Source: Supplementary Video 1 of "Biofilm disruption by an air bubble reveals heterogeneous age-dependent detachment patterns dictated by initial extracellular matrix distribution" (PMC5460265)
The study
The authors grow young Pseudomonas aeruginosa (wild-type PA01) biofilms on the glass floor of a microfluidic channel 50 µm tall, pass a long air bubble over them as a controlled mechanical insult, and test how the response depends on biofilm age and on the extracellular matrix.

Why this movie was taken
Earlier work mostly compared biofilms before and after a bubble; this movie follows the process in time. The large square is a biofilm patch, 400 µm on a side, on glass printed with a hydrophobic coating (OTS); the surrounding glass is hydrophilic and carries fewer attached bacteria. The biofilm is probably 8 h old (inferred from the text). The bubble is about 2.5 mm long, travels at 250 µm/s and takes about 10 s to cross a patch. Single grey-scale view; the imaging mode for this movie is not stated. 50 frames, given as 10 frames per second, 5 s in total; no clock or scale bar.

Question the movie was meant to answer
Does the arrangement of bacteria on the patch and on the glass around it change with the bubble's passage, and if so where, how and how fast?

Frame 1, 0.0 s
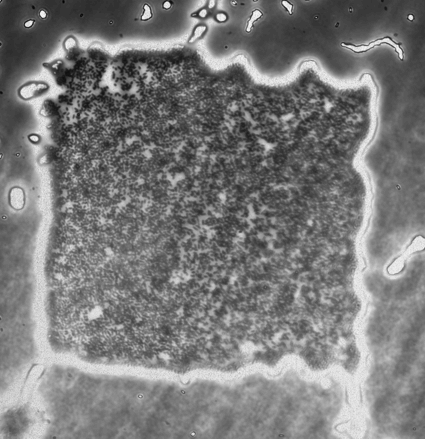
Pseudomonas aeruginosa has colonised the hydrophobic patch as a crowded, nearly confluent layer of rod-shaped cells. Single rods are resolved where the layer is loosest, packed side by side with small bare gaps between them, as expected of a young biofilm only a few cells thick. Such cells attach by surface appendages and adhesins, divide in place, and secrete a matrix of polysaccharide, protein and DNA; in other work the polysaccharide Psl on the cell surface joins neighbours and holds them to the substrate (PMC2654510). Matrix is not labelled here, so its distribution cannot be seen. On the hydrophilic glass, far fewer cells have settled.

The experiment asks whether this adhesion and cohesion withstand an air bubble, whose moving air–liquid interface can pull on cells by capillary force and whose thin underlying film can drain or rupture.

The layer is still continuous across most of the patch. Toward one corner, the rods stand out more sharply around larger gaps, through either sparser attachment, early rearrangement or locally thinner liquid; one frame cannot separate these. Outlined, droplet-like bodies on the surrounding glass suggest retained liquid under a bubble that has already arrived, and the movie's own description says the holes form after its passage. The broad bright border around the patch may be partly optical halo. This is probably not an untouched baseline.

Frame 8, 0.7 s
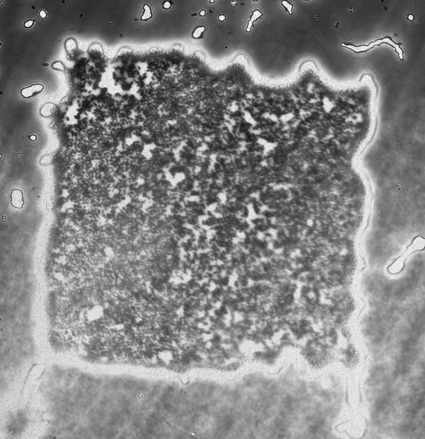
The biofilm is losing its continuity: neighbouring cells are being drawn together into denser clumps, and bare gaps open between them. Gaps already present near the sparse corner widen and merge first, while others grow at many separate sites through the centre and far half of the patch. The lower left part of the layer, below the sparse corner, keeps its fine, even texture, so cohesion is failing locally rather than along one sweeping front.

Cells crowd at the gap margins, which favours lateral gathering over simple removal, although some detachment cannot be excluded. Growth and twitching usually rearrange cells over minutes to hours, so a passive pull is more likely unless playback is greatly speeded up; no clock settles this. Most likely, a liquid film under the bubble is thinning and rupturing, and capillary forces pull the cells together where matrix adhesion is weakest. Droplets on the glass beside that corner and the adjoining margin shrink or separate from the border, in places exposing single rods, while the colonised patch stays in place. That supports drainage or evaporation and the earlier suspicion that this was no untouched baseline.

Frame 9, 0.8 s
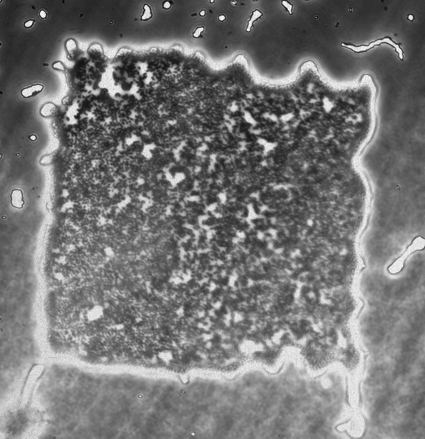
The biofilm barely changes over this short, single-frame step. The clumps and gaps, including the large merged gap near the sparse corner, keep almost the same outlines, and no new gap clearly opens. An isolated pair of rods on the glass beside that corner also stays put. So brief an interval shows only that the cells are not moving abruptly; it does not show that clumping has stopped or that matrix has locked the clumps in place.

The bright rim around the patch looks narrower and its small lobes are better outlined, but the whole image dims by about an eighth at the same moment, bare glass included. An exposure change would do that, so the rim gives no good evidence here of liquid draining from the margin. The slow gathering of cells already under way therefore remains the best description, probably under a film that is still thinning.

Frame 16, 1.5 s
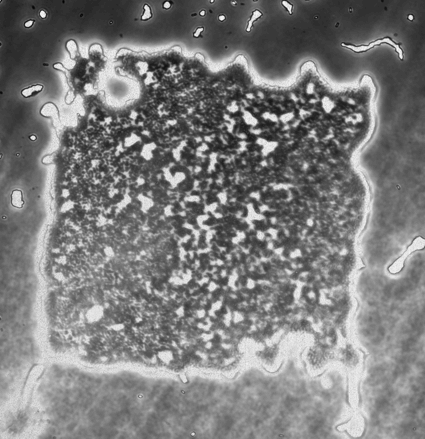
The biofilm now fails abruptly near the sparse corner. The network of cells beside the large merged gap holds at first, then gives way to a round, cleared hole, roughly 40 µm across on the 400 µm patch, that opens quickly, widens a little more and nearly stops. A second gap breaks through to the patch margin, leaving the corner cluster almost cut off. Near the opposite, lower corner, gaps also merge into a notch in the edge.

The smooth, round outline suggests surface tension: the liquid film probably ruptured and its contact line retracted over hydrophobic glass, dragging weakly anchored cells with it. Whether they were packed into the margin or detached is unresolved. Elsewhere, existing gaps become cleaner and some enlarge, while clumps largely stay in place, so cohesion or adhesion still resists.

The hole develops the same bright border around a grey centre as the patch edge has, so the bright rim around the patch is probably partly an optical halo rather than liquid alone.

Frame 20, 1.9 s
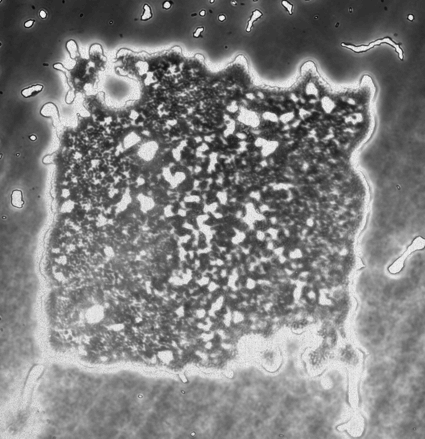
Failure of the biofilm is now spreading by growth of existing gaps rather than by a new front. Two gaps in the half nearest the sparse corner widen and round off, one slowing after an early expansion, the other still enlarging and absorbing a small neighbour. A narrow bridge of cells survives between the first and the next gap. At the lower margin, two notches expand and join late in the interval, leaving a lobe of cells standing between them whose link to the biofilm edge is obscured by the bright halo.

Rounding supports surface tension pulling a liquid edge back over the hydrophobic glass, carrying cells where their hold is weak. Many nearby gaps stay angular and barely move, and the earlier round hole has stalled, so their edges are probably pinned by better-anchored cells or matrix. Local variation in adhesion, cohesion or film thickness could explain this patchiness; the frames cannot separate them, nor show whether the displaced cells were packed into the gap margins or lost.

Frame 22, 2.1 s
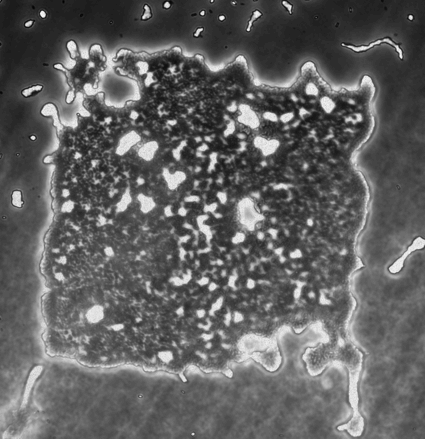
The biofilm opens another large breach, now deep in the patch interior. An irregular gap right of centre lengthens first, then broadens and rounds off, and its middle turns grey like that of the first large hole. One edge stays ragged, with a projecting clump, so some cells there probably still hold. Nearer the sparse corner, the smaller of two paired gaps lengthens by absorbing small openings at its end, yet the narrow bridge of cells between the pair survives.

Again the response is selective: most gaps barely move. Probably a retracting liquid edge pulls cells until better-anchored ones or cohesive matrix pin it. At the lower margin, the lobe between the joined notches can now be followed back to the biofilm edge, so cells there still hold together.

The whole image dims by nearly a third over this interval, bare glass included, so the fading of fine pores and the thinner bright rim cannot be read as cells or liquid moving.

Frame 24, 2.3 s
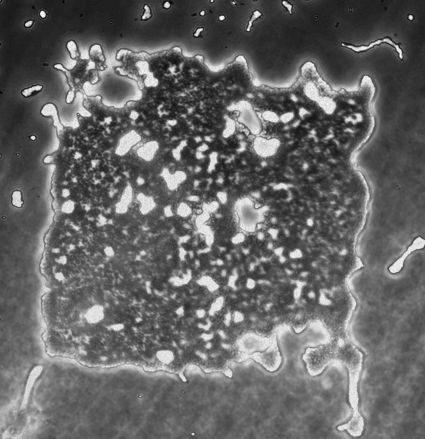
The biofilm is now failing mainly where only narrow bridges of cells separate neighbouring gaps. Two gaps near the far upper margin join first, while a large gap below them lengthens until only a thin strand of cells divides it from the next, which has rounded off. Slightly later, two gaps beside the first round hole fuse, and a branching chain of openings coalesces in the patch centre.

Each bridge probably carries capillary pull from both sides with few attachments to the glass, so losing some would let the rest give way quickly. Yet the bridge between the earlier paired gaps still holds, and thin, ragged strands persist along the lengthening gap, so local anchorage or matrix cohesion still matters. Some displaced cells evidently gather into these strands; detachment remains unresolved.

One correction: the first round hole had only paused, since it now widens toward the corner cluster and takes in an adjoining gap, so pinning there was temporary.

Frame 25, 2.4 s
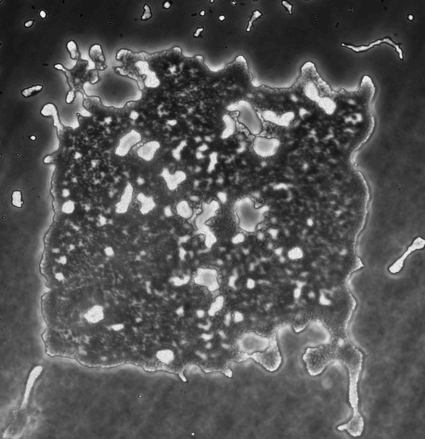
The biofilm keeps tearing at existing openings, now mostly in the patch centre. The branching chain of gaps there widens and smooths into one curved breach, leaving ragged strands along its side. Below it, a small irregular gap expands abruptly into a broad, angular hole. Near the long gap in the upper half, two small neighbours fuse as the cells between them give way, as expected if narrow bridges have too few attachments to resist capillary pull.

Crowded cells and partly closed pores line the new openings, supporting displacement into the margins; some loss remains possible. The thin strand below the long gap and the older paired-gap bridge still hold, so anchorage or matrix cohesion remains uneven. The right side barely changes.

Several gaps now look grey inside, including the rounded one beneath that strand, but the whole image dims by about a fifth at the same step, so this is not evidence that their liquid has just thinned.

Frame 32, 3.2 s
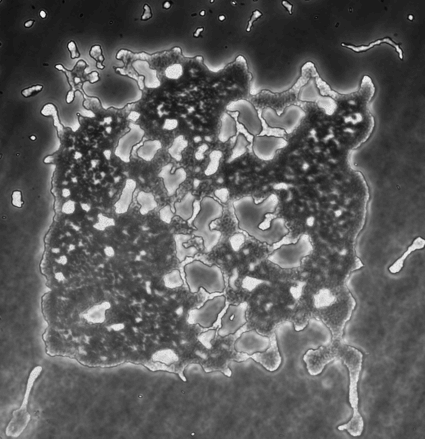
The biofilm is turning from a perforated layer into a network: many openings in the centre and right of centre expand almost together, squeezing the cells between them into thin strands. The centre tears fastest in the first half of the interval, when the angular central hole rounds up and two openings below it break through, one leaving a small clump inside. The larger hole beside them engulfs neighbouring gaps, and the ragged cells caught between contract into a compact clump. Growth in the centre then eases, but gaps nearer the sparse corner speed up, so the patch as a whole keeps opening at a similar pace. Many strands survive, so matrix cohesion or residual liquid probably holds them where adhesion to the glass has failed.

The pattern resembles dewetting of a thin film from many weak points; in dewetting polymer films, the rims of growing holes meet and merge into a polygonal network of ridges (PMC6510987). The fine-textured lower left and much of the far right side persist.

At the sparse corner, the cluster thins and two lobes separate from it. On the surrounding glass, a diffuse deposit beside the lower left corner, which has been shrinking since the start, becomes a compact, sharply bounded body, while the other deposits stay put.

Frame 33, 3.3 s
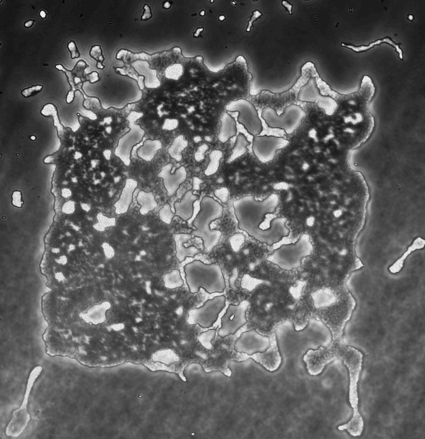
The biofilm keeps opening at much the same pace as before, with the activity shifting from the centre toward the sparse corner's quarter and the far right. The first of the paired gaps near the sparse corner extends at both ends, and at its upper end the cells separating it from a small neighbouring opening part, so the two join. The strand between the pair still holds, so the cells at the gap's ends were probably less firmly anchored than those along its side. A small hole lengthens at the edge of the fine-textured lower left, and several other small openings grow.

The large central breaches and the thin strands between them keep their shapes over this short step, which suggests that capillary pull there is nearly balanced by cell anchorage, matrix cohesion or pinned liquid edges. The patch as a whole is not at rest. Inside existing gaps, the centres darken slightly relative to the surrounding glass, through residual liquid thinning or a shrinking optical halo.

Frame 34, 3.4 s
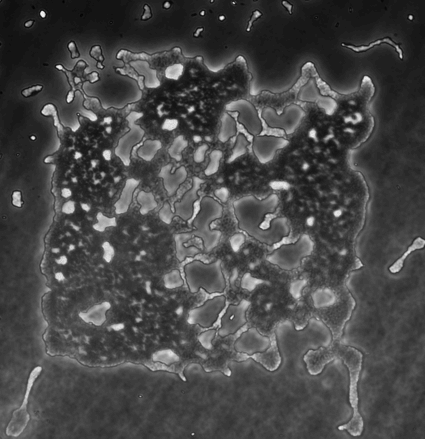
The biofilm continues to give way at narrow bridges. In the patch centre, the cells separating a long gap from a small opening at its upper end part, so the two join, while the thick strand alongside survives. Just below, another large gap extends into one corner and becomes more angular, and a small opening right of centre lengthens. Capillary pull therefore probably persists and exceeds anchorage or matrix cohesion where a bridge is thinnest or a gap edge is least pinned. Most strands, the trapped clump and the fine-textured lower left stay put over this short step, showing no sign that the cells spread back into the cleared areas.

Gaps look greyer with almost unchanged outlines, but the whole image, bare glass included, dims by about a quarter at this step, so most of that greying is an exposure change and says little about liquid inside them.

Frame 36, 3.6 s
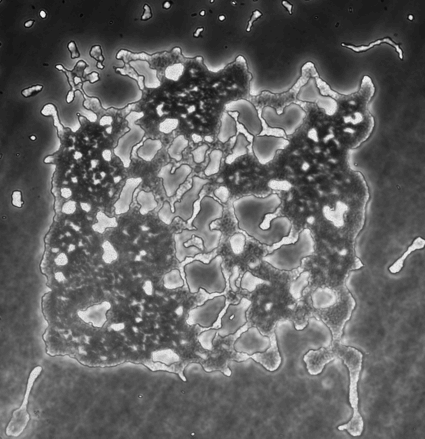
The biofilm's long-resistant far right side now starts to yield: a small gap there broadens, then opens quickly into a lobed hole that appears to take in neighbouring pores. A tongue of cells projects from its upper edge and the outline is scalloped rather than round, so the retracting liquid edge is probably still held at points where cells are better anchored. The delay suggests that this area held until a local threshold was passed, through film thinning or gradual loss of attachment, rather than being immune.

Elsewhere failure is piecemeal. Two small gaps near the sparse corner fuse, as does a pair near the left margin, and a few central openings extend. The clump trapped in the centre becomes more compact, consistent with cohesion outlasting its hold on the glass. Most strands and the lower left persist. Gaps, strands and bare glass brighten together at the end of the interval, so that brightening is an exposure change, not a response of the cells.

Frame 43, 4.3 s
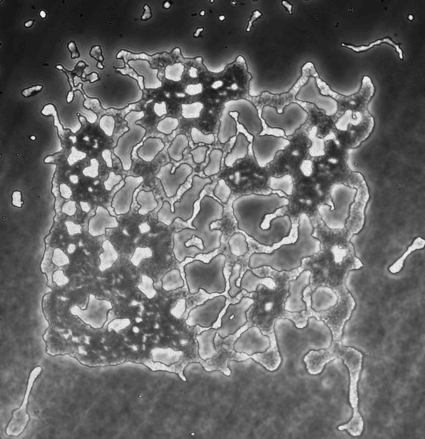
The biofilm's surviving dense areas now perforate as the network extends into them. On the far right, the lobed hole expands first, then slows. Near the far upper margin, angular openings then break through the fine-textured layer, followed by gap growth and merging along the left and upper right. The large central breach also spreads sideways and upward, and a small hole on the right opens late. As the centre quietens, the far right becomes the most active part of the patch, so failure moves from the areas already torn into those that had held.

These openings start at small existing pores, so the pores are probably weak points where cells attach least or the liquid film is thinnest. Around the right-hand hole, fine pores vanish and the cells form an even band against an almost unmoved outer edge, supporting sideways packing, though some loss remains possible. Older strands and the bacteria on the surrounding glass stay put, so already compacted cells appear to resist further pull.

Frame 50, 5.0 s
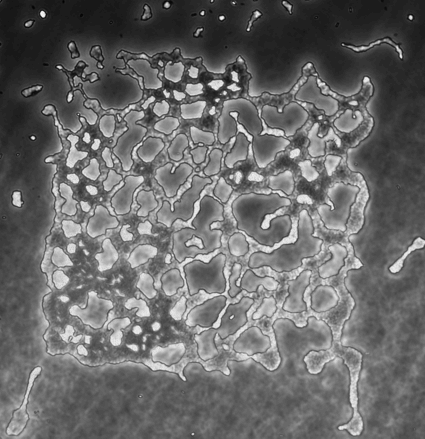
The biofilm's last fine-textured areas now break up, bringing most of the patch into the network. Along the right margin and lower right, small pores widen early into rounded holes, and soon the dense region in the upper right splits into several openings with little clumps between them. The dense centre and lower left corner follow as their pores enlarge or merge. Growth slows late everywhere except the lower left, leaving only remnants of the original layer: the broadest at lower left, with smaller ones along the far upper margin, the left side and the upper right.

New holes again start at existing pores, while old strands and large breaches barely change. Delayed regions were therefore probably better anchored or under thicker liquid, not immune. As gaps open, nearby cells shift from a dark, fine texture to paler, grainy bands, consistent with crowding and perhaps piling up, although loss of surrounding liquid or halos could also change their contrast, and some cell loss is possible.

Bacteria on the surrounding glass stay put. By the movie's end, adhesion has probably failed at many points, yet cohesion preserves connected strands, as expected from capillary-driven dewetting; no regrowth or re-spreading is visible.

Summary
*P. aeruginosa* forms a crowded layer on the hydrophobic patch, held by attachment to the glass and, as known from other work, by secreted matrix joining cells (PMC2654510). At 0.0 s the layer is nearly continuous but already pocked with small gaps. By 0.7 s cells gather into clumps as the gaps widen everywhere except the lower left. A round hole about 40 µm across clears near the sparse corner by 1.5 s, and notches open at the lower margin. From 1.9 to 2.4 s gaps enlarge and merge as the bridges between them give way, and the pace rises. From then until about 4.0 s the patch opens at a fairly steady rate, while the main activity moves outward: the centre becomes a network by 3.2 s and the far right opens from 3.6 s. By 5.0 s growth has slowed and most of the patch is a mesh of strands, with fine-textured remnants broadest at lower left and smaller ones at the upper margin, left side and upper right.

The likely mechanism is dewetting: a thin liquid film ruptures at weak points, and retracting liquid edges drag cells where adhesion fails, while cohesion keeps the strands connected. Merging rims leave a similar polygonal network in dewetting polymer films (PMC6510987). Film, matrix and forces are not directly visible. Times are playback times. Image brightness jumps at 0.8, 2.0 to 2.1, 2.4, 3.4 and 3.6 s are exposure changes, not events in the biofilm.

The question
Yes on the patch: the bacteria rearrange from a near-continuous layer into a connected network. Openings start at many scattered sites, mostly at existing gaps, then grow and merge, with the sparse corner and centre ahead of the far right and lower left (compare 0.0, 1.5, 2.4, 3.4 and 5.0 s). On the surrounding glass, droplets near the sparse corner and upper margin shrink in the first second and most bodies then stay put; one deposit near the lower left corner shrinks gradually from the start and is sharply bounded by about 3.3 s.

The answer is partial. Change and location are clear, but dewetting is inferred. Neither bubble end is identifiable and no untouched baseline is shown, so the link to bubble passage rests on the background and the movie's description. The description gives 10 frames per second and 5 s in total, but with no clock real speed is not certain. Displacement is supported, but detachment cannot be measured.

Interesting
1. The patch's outer edge largely holds while its interior tears, except at the sparse corner and lower notches. Edge cells may be better anchored, or the wettability boundary may pin the liquid. The pattern is fairly certain, the cause uncertain. Test: grow patches on uniformly hydrophobic glass and compare edge retreat.

2. Openings start at existing pores, and the finest-textured area, at lower left, is among the last to fail. Local packing may set when adhesion or the film fails. Moderately sure, since film thickness may also vary. Test: map cell density before the bubble, measure film thickness by interferometry and predict where holes open.

3. Dark, fine-textured cells become pale, grainy bands, and thin strands persist, some with a free end inside the central breach. Gap centres also darken gradually, from more than twice the brightness of the surrounding glass at 2.4 s to about equal by 5.0 s in several gaps, a trend that exposure changes do not explain. Cells may pile up into cohesive rims; drainage or a shrinking halo could also change the contrast. Compaction is likely, piling uncertain. Test: image fluorescent cells and stained matrix by confocal microscopy, count cells before and after, and repeat with Pel- or Psl-deficient mutants or DNase.

